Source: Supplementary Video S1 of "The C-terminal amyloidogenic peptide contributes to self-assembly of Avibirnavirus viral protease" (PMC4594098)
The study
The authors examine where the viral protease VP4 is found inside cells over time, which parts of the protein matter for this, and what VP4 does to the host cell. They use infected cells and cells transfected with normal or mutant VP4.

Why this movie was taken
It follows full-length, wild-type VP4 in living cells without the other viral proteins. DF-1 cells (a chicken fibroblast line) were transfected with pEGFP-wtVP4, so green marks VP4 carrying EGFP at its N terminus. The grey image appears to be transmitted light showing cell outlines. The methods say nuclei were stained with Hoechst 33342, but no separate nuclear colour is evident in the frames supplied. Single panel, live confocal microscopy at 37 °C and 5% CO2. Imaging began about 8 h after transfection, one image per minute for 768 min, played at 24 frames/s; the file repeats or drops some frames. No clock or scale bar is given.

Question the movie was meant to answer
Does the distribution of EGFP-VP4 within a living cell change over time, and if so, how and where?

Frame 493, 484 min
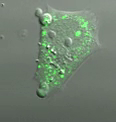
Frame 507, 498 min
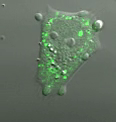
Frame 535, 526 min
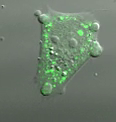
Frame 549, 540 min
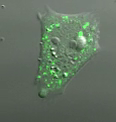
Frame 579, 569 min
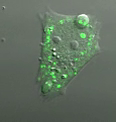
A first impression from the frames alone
The VP4 focus turns within the nuclear outline while the nucleus-associated landmarks stay put. Seen: the focus goes from oblique (461 min) through upright (504 min), leans the other way (526 min) and approaches horizontal (569-592 min). The nucleolus-like bodies change bearing by only a few degrees, and the focus keeps its distance from them. Inference: in the first 300 min the focus was carried round by the nucleus. Later it probably turned as a compact body in its own small space, so it is held in position but not rigidly linked to chromatin or lamina. I know of no reported independent rotation of a VP4 assembly, but I cannot check novelty here. Reshaping, or tumbling out of the plane, could give the same projection.

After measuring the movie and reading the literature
A viral protein rod slowly turns inside nucleus
In one living chicken cell, the long axis of a small viral-enzyme body, probably inside the nucleus, swung by about 80 degrees and then to roughly 135 degrees over about two hours while two nucleoli hardly changed their line, though the body also became stubbier and its depth was not recorded.

This rests on one VP4 body in one cell. The movie has no depth series and no nuclear dye, so whether the body is inside the nucleus and how it moved in three dimensions cannot be tested here.

EGFP-VP4 forms one bright elongated body inside the nuclear outline. It moves with the nucleoli and resembles short rods seen inside DAPI-stained nuclei at 6 and 12 h in the paper, so it is probably intranuclear.

The reported turn is present. After dropping duplicate frames, the axis in brightness images goes from 29° at frames 461-480 to 165° at 581-600; a separate fit to green agrees. Meanwhile the line between the nucleoli turned 9-15° and their spacing and the body's place held. No comparable swing occurs elsewhere: over 120 frames the change was 126° here, at most 43° before and 49° after.

I tested turning against simple reshaping. Blending the image before into the image after moves the axis through horizontal, whereas the real axis went through vertical; at frames 481-530 a rotated copy of the earlier image fitted better in every bin. That supports the first roughly 80°. The rest is less secure. One bin (551-560) is almost round, an earlier bin is almost round in the green signal, and from 551 the blend fits as well or better. The body became lastingly stubbier, and its axis backed up twice. Growth or tilt therefore contributed, and multi-step reshaping remains possible.

The first reader's view of the early movie needs correcting: the nucleus carried the body's position, but the axis drifted the opposite way and wandered. The simplest account is slow, irregular reorientation of a compact body held in place. A chromatin pocket, looseness from the lamina and driven turning are untested.

The paper describes the movie as assembly and coalescence. I viewed all eight figures and the supplement text and found no rotation; the rod-to-stubby change is visible in Fig. 2e. The nearest paper I opened shows obstructed, chromatin-dependent movement of nuclear vimentin bodies, which makes local trapping ordinary. Papers on intranuclear actin rods and IMPDH/CTPS filaments gave no rod turning against nucleoli in the passages read. What remains new is this one case of angle change. The other movie has no rod. Three-dimensional imaging of many rods with a chromatin marker would settle it.

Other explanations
1) Reshaping by uneven growth or fusion without rotation, about 15%. For: lasting stubbiness, near-round bins and post-shape fits from 551 on, stubbier bodies at 24 h in Fig. 2e. Against: a simple morph goes the other way round, and fits worse at 481-530; a multi-step reshaping is not excluded. 2) Tumbling out of plane as main cause, about 10% (still reorientation, but not the angle measured). For: the ratio falls mid-turn. Untestable without z. 3) Whole nucleus turning or rolling, under 2%: nucleolar line turns 9-15° only, spacing and offset hold. 4) Compression, noise, passing bleb or neighbour, about 3%: two fits and direct viewing agree. Separately, the focus might lie in cytoplasm above or below the nucleus, about 5%: this would leave the turn real but remove its nuclear meaning.

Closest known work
Nearest opened: PMC535927 (passages): GFP-NLS-vimentin bodies and microinjected beads in nuclei show mainly obstructed or confined movement linked to local chromatin. Same: an inert body held locally in a nucleus. Different: translation is measured; in the passages read, rotation appears only as a correction for cell movement. Left as new: one VP4 body changing angle relative to nucleoli. PMC5225641 (passages): live assembly of intranuclear actin-cofilin rods in Dictyostelium; no rod turning found. PMC6220823 (passages): live movement, twisting and fusion of IMPDH/CTPS filaments; no turning relative to nucleoli found. PMC4298086 (passages): cytoplasmic IMPDH2 rods and rings, mainly stationary over up to 30 min. PMC5053997 (passages): nuclear actin polymers; no rotation found. PMC5638882 (not opened; abstract): rotation of endocytic gold-nanorod cargo, not nuclear. PMC4594098 (source, opened): same movie, rotation not reported.

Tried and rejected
The first tracker jumped to a neighbouring aggregate at frames 457-531; those values were discarded and the focus re-anchored by eye. Angles from green alone were distrusted after chroma blocks appeared and repeated on brightness. Whole-nucleus turning: rejected with two nucleoli. Simple before-to-after morph: rejected for frames 481-530, not separable from 551 on. My earlier statement that the binned image never became round was wrong: green bin 490-504 (1.14) and brightness bin 551-560 (1.20) come close. Diffusion against directed motion was not fitted: one object, one excursion.

